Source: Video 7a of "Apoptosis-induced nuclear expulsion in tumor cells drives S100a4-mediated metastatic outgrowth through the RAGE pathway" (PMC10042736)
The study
The authors treat cultured tumour cells with drugs that induce cell death, film their chromatin, and test the roles of caspases, calcium and Padi4, a calcium-dependent enzyme that citrullinates histones.

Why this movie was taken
It is one of four matched movies of 4T1 mouse breast cancer cells, with or without Padi4 and with or without caspase-3 knockdown. By caption and file order this is the one with both Padi4 and caspase-3 intact. Cells were serum-starved and given navitoclax, a BCL-2 inhibitor that induces apoptosis. Green is H2B-GFP, a histone tag marking chromatin; no other marker is shown. Single panel, widefield or spinning-disk confocal (not stated which). 241 frames; the printed clock runs 00:00 to 48:00, probably hours:minutes, which would be about 12 min per frame. Scale bar 50 µm. It is not stated when the drug was added relative to the first frame.

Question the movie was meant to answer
What happens to the chromatin of these cells over time under navitoclax, as a reference for cells lacking Padi4 or depleted of caspase-3?

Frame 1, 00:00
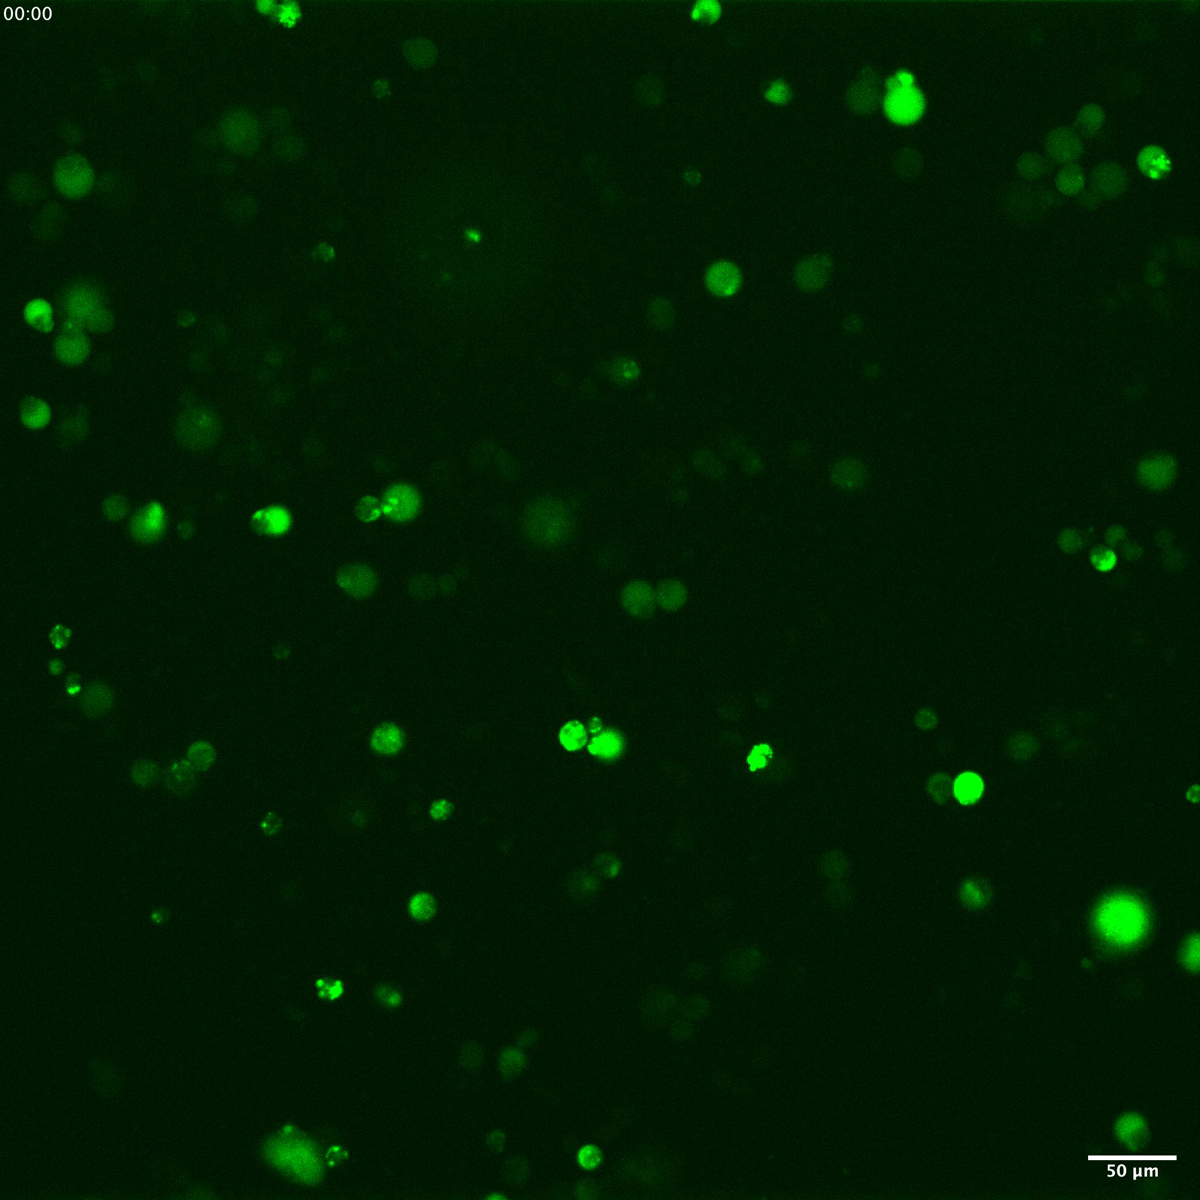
These 4T1 mammary carcinoma cells carry GFP on histone H2B, so the signal reports where chromatin, or histone released from it, lies. In healthy cells, BCL-2 family proteins hold BAX and BAK in check. Navitoclax blocks BCL-2 and BCL-xL, and from other work the mitochondria then leak cytochrome c, caspase-9 activates caspase-3, and caspase-3 frees the DNase CAD, so chromatin condenses and is cut up. Padi4 could oppose that compaction: calcium activates it, and citrullination removes positive charge from histone arginines, loosening their grip on DNA. In later work on tumour cells from the same laboratory, apoptosis with Padi4 activity leads to nuclear expulsion, in which citrullinated chromatin spreads outside the cell (PMC12317086).

This first frame does not show how these cells start. It is identical to the movie's last frame, so it shows dead cells at the end of the experiment, placed at the front by a file error. The smooth, dim H2B balls and the cells with bright clumps belong to that late state and say nothing about the population when filming began. The baseline has to come from the next frame, and changes between 00:00 and 00:12 are not biological.

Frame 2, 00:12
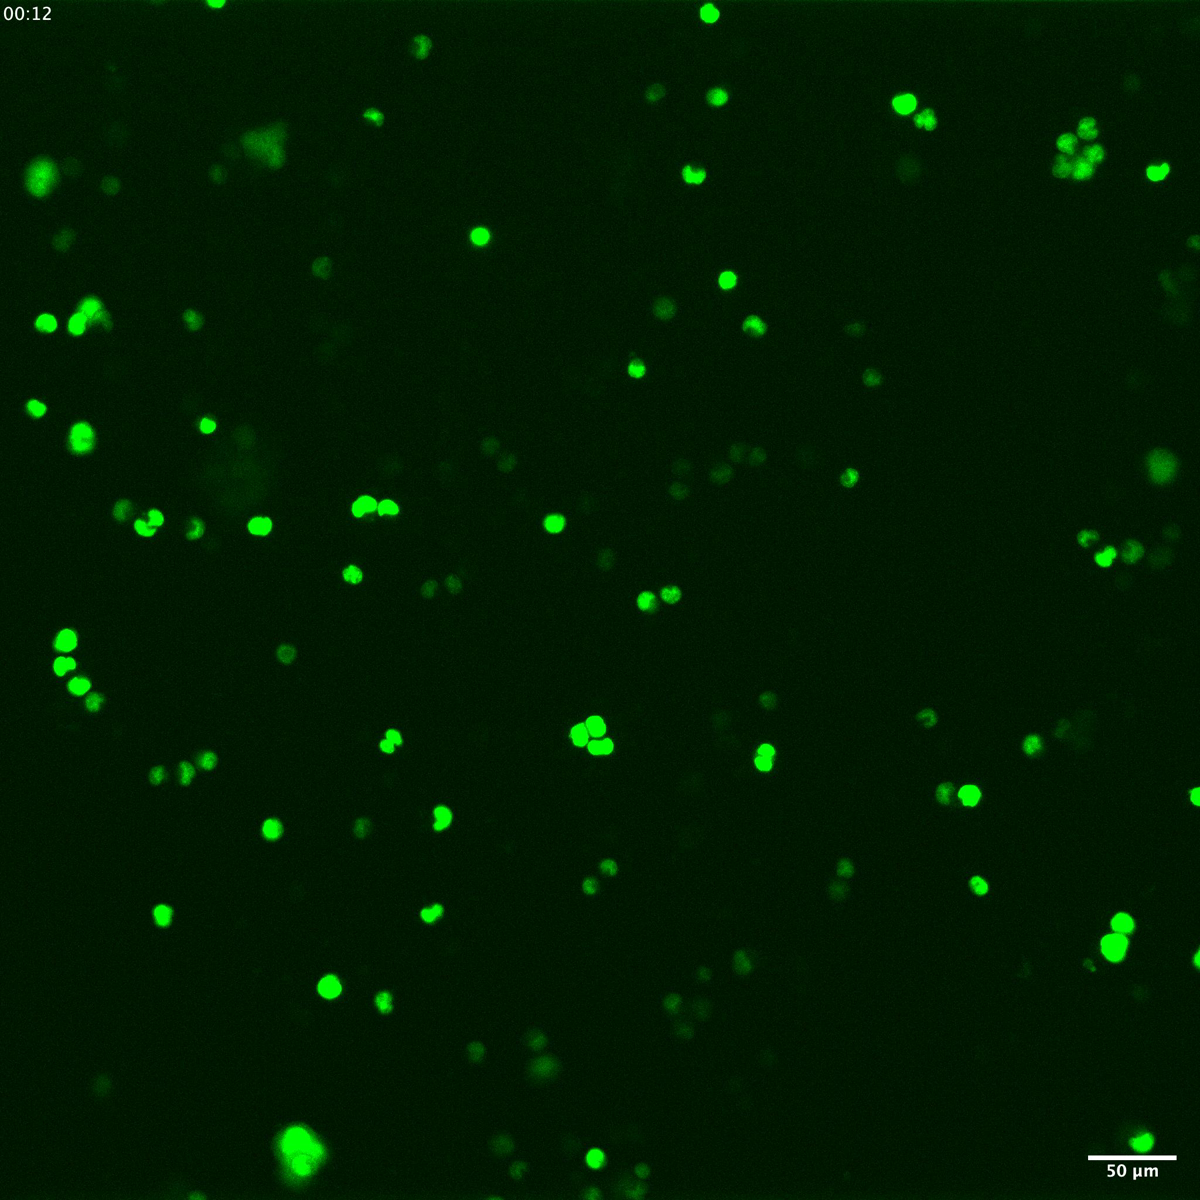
This is the true baseline: most cells still hold their chromatin in one compact, smooth nucleus, about 10–15 µm across. Navitoclax has therefore not yet driven most of them into visible nuclear breakdown, although the time since drug addition is not stated. Nothing can be inferred about the step from 00:00, because that frame belongs to the end of the movie.

Many nuclei are kidney-shaped or two-lobed. In rounded cells, the centrosome and Golgi often sit in such a dent, so lobing alone does not show fragmentation, although a few could be early apoptotic. The nuclei lack the flat, oval outlines of well-spread cells, consistent with cells that are rounded or loosely attached after serum starvation.

A faint H2B haze, roughly 45 µm wide with a few dim bodies inside it, already lies among the cells in the left half of the field. It could be a cluster of cells floating above the focal plane or chromatin released before filming. No cell is seen releasing chromatin yet.

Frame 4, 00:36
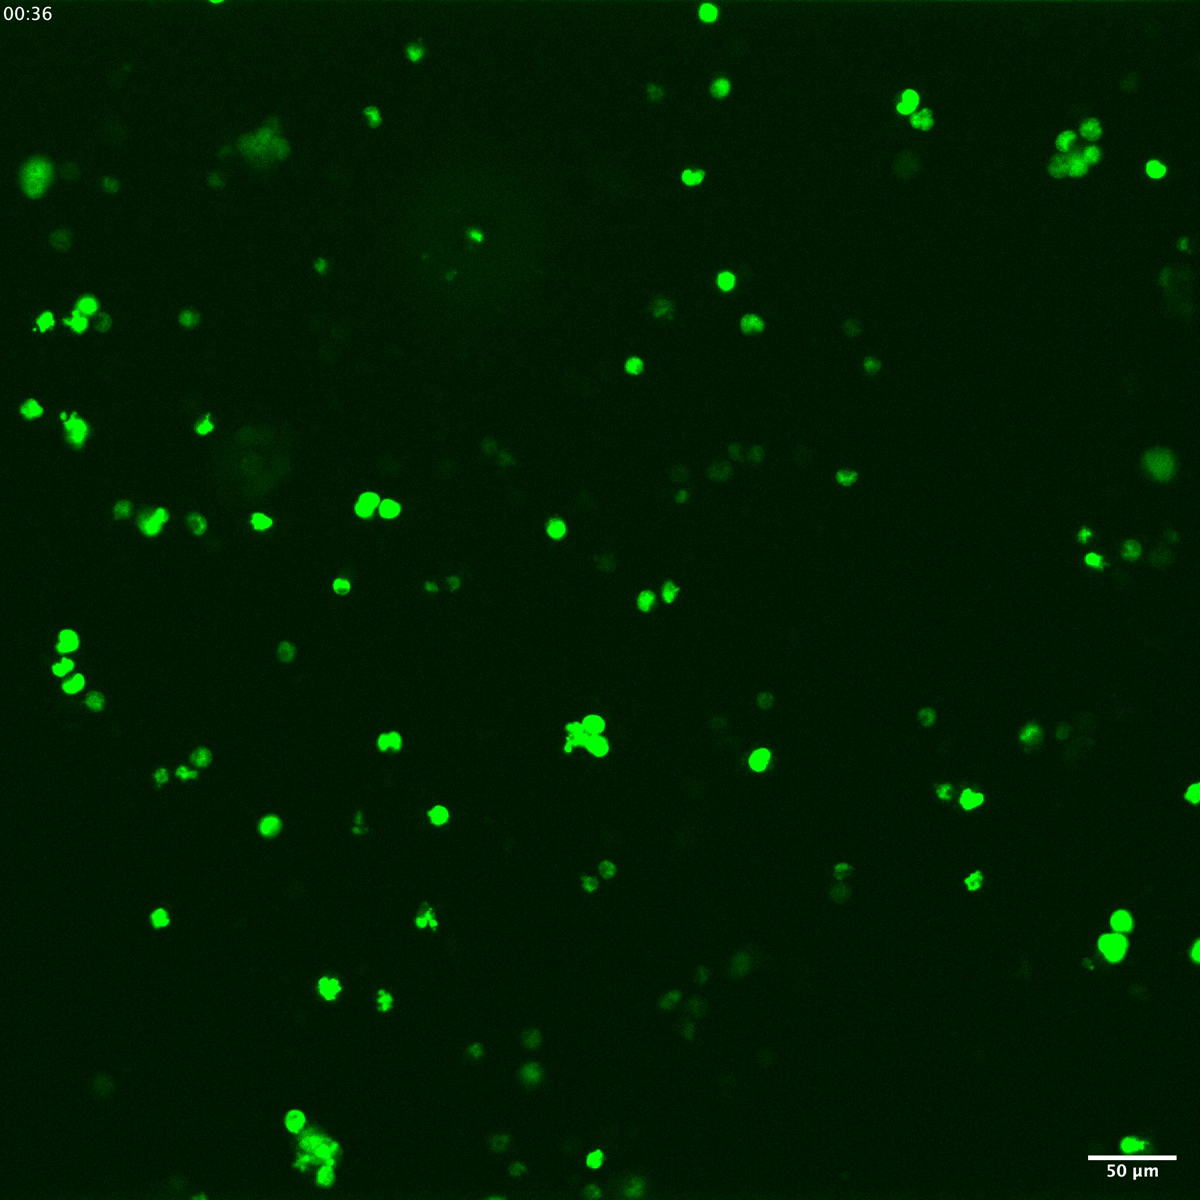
One cell has released much of its chromatin, and others are breaking up their nuclei. Between 00:12 and 00:24 a bright, round nucleus becomes a small remnant with a few specks, inside a faint H2B halo nearly 100 µm wide. The halo persists at 00:36. Small free nucleosomes should disperse within minutes, so this is probably decondensed chromatin still tethered as a mesh, released through a ruptured nuclear envelope and plasma membrane. Padi4 citrullination could have loosened it, but H2B cannot show that.

Elsewhere, smooth nuclei turn knobbly or split into clumps, a few by 00:24 and more by 00:36. This fits apoptotic fragmentation: from other work, caspases cleave the lamins and switch on ROCK-driven actomyosin contraction, and both together tear the nucleus apart (PMC8508646). Some lobed nuclei I treated as possibly normal now break apart, so their lobing may have been early apoptosis. Many neighbours remain smooth, as expected if each cell reaches mitochondrial failure at its own time.

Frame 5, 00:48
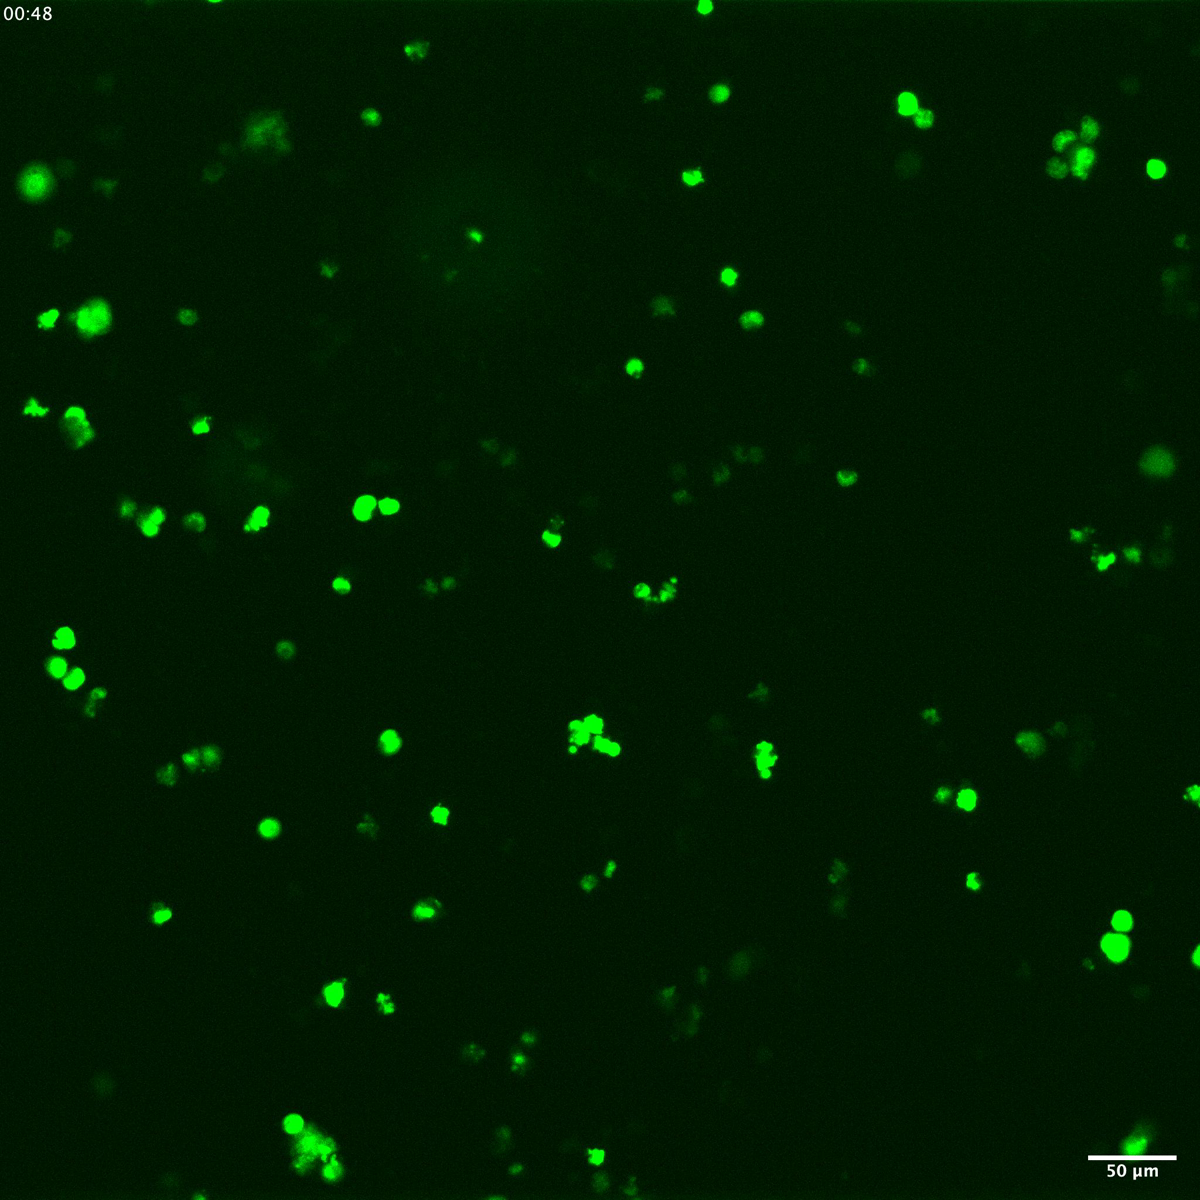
More cells enter the fragmentation phase of apoptosis, each within one 12-minute step. A bright, smooth nucleus becomes a cluster of rounded lumps, two adjoining nuclei scatter into beads, and smooth members of the central clump turn lumpy. This speed suits actomyosin contraction pulling on a weakened lamina, with blebs probably carrying pieces outward.

Fragmented outlines are not necessarily final. Several lobed or clumped nuclei now look compact and round, perhaps because blebs retract and pieces regroup, although rotation could also hide lobes. Lobing alone is therefore a weak marker of stage.

Other cells show a dense chromatin mass beside or within a dimmer, granular H2B body, and one clustered group becomes a hazy mass about 25 µm wide. Swelling with histone leaking into the cytoplasm is possible, but defocus or overlap could look similar. The earlier halo and its remnant hardly change, supporting tethered chromatin over freely diffusing nucleosomes. I see no second clear burst.

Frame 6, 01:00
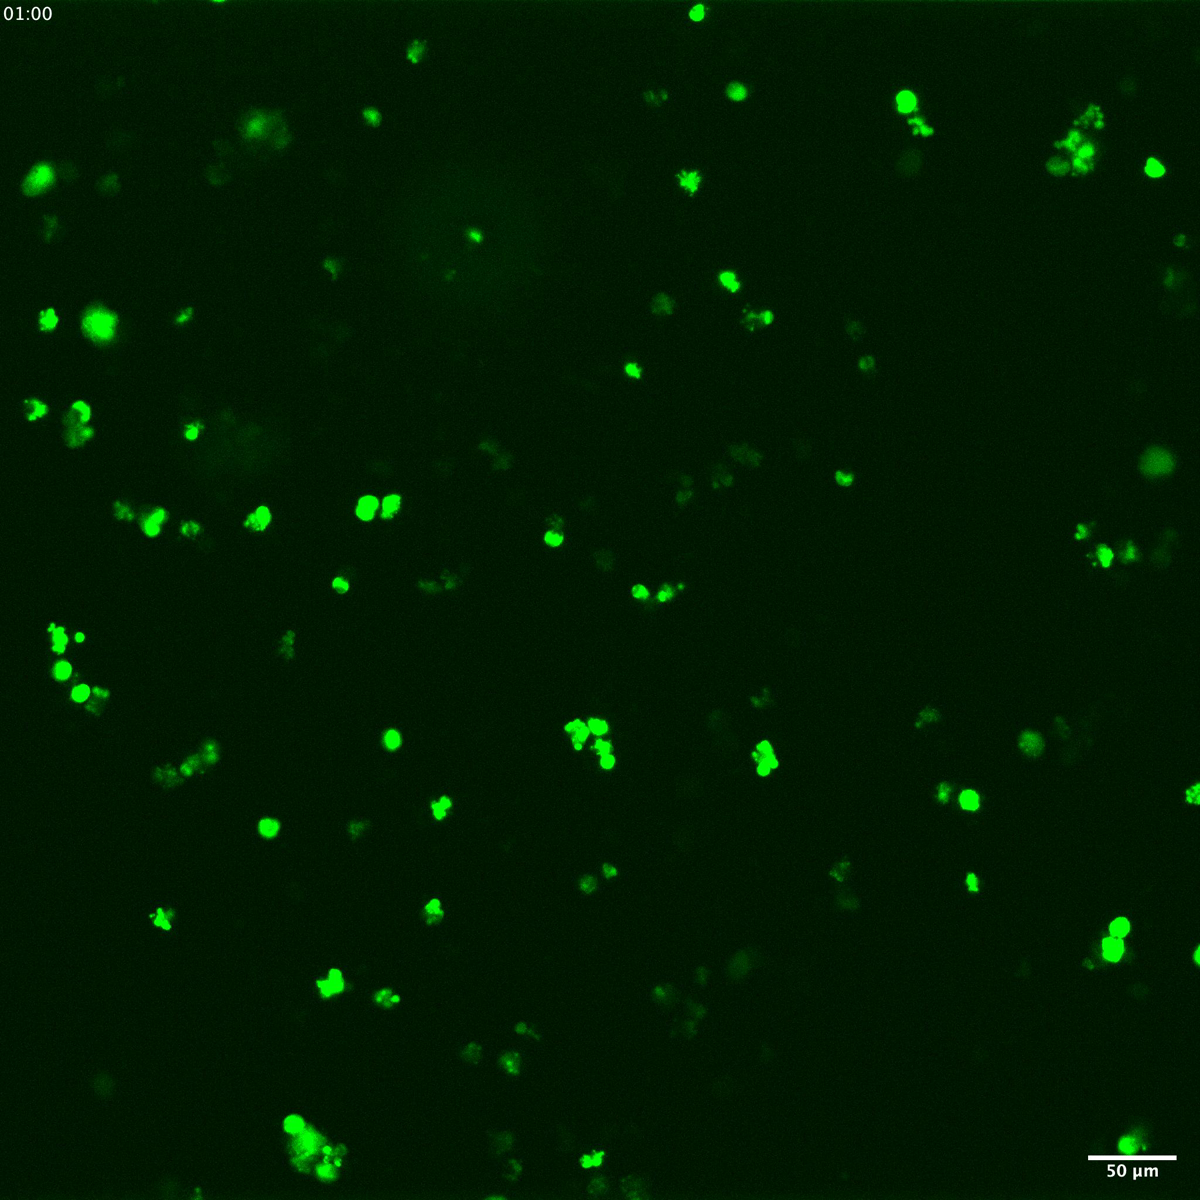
Apoptotic fragmentation is still spreading cell by cell, and contact with a dying neighbour does not set the timing. In a group of three touching cells, one lobed nucleus breaks into a beaded cluster with one piece several micrometres away, while the other two stay smooth. Elsewhere a compact nucleus becomes scattered specks beside one clump, and a dim ring-like nucleus turns knobbly. That asynchrony fits each cell reaching mitochondrial failure independently, with contraction and blebbing probably then distributing the pieces.

A previously lobed nucleus now looks round and smooth, again compatible with either regrouping or rotation.

The faint haze of about 45 µm that was there at 00:12 is not a new release: its centre has faded from roughly 14 grey levels above background to almost none, and the dim bodies inside it are moving apart. A loose cluster of cells drifting out of focus, or old debris dispersing, explains this better than a cell bursting now. The first halo and its remnant persist, so most dying cells so far keep their chromatin in compact pieces rather than spilling it.

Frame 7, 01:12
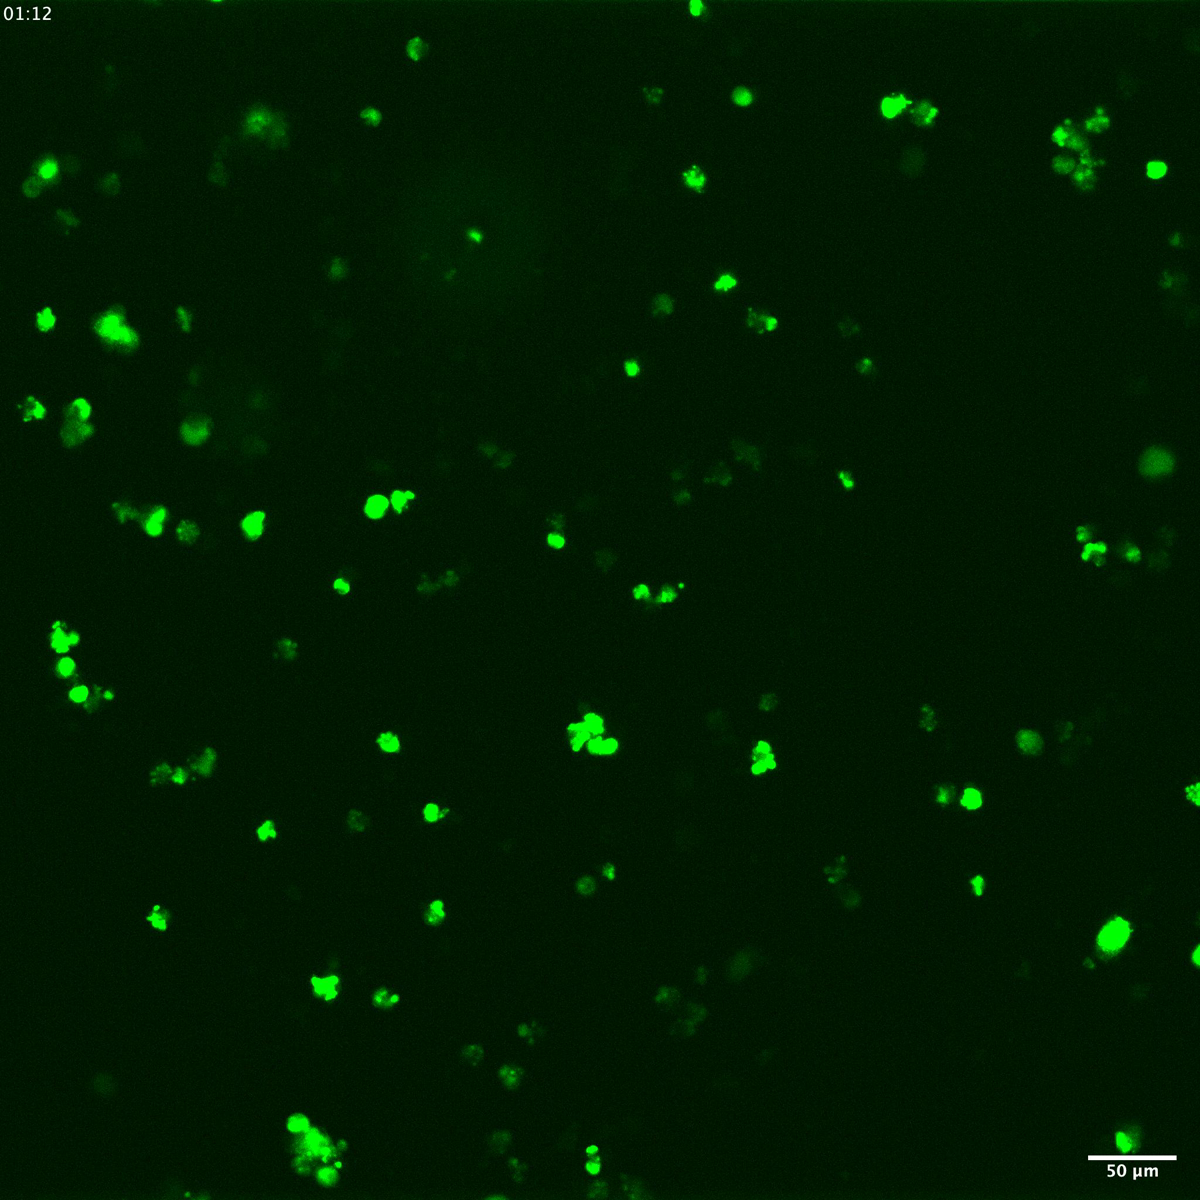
One dying cell passes from compacted to dispersed chromatin: a condensed mass with attached clumps becomes a smoother, dimmer H2B body roughly 18 µm wide, close to whole-cell size, within one 12-minute step. Neighbours stay sharp, so a general focus change is unlikely, though this cell could have moved out of focus. If real, the chromatin has loosened into a rounded, sharply limited volume, either inside the cell or in a bulge beside it; H2B alone cannot tell which. Padi4 citrullination, or water entry as the cell loses osmotic control, could do this.

Apoptotic fragmentation continues elsewhere: two smooth, round nuclei turn lumpy, and one of a touching pair throws out lobes while its partner stays smooth. Other cells draw together, with a granular clump becoming one smooth mass and a three-lobed nucleus becoming round with small beads. That is compatible with bleb retraction or rotation.

The faint old haze has resolved into several dim, separate bodies, so a drifting group of cells is its likelier source. The original halo and remnant persist.

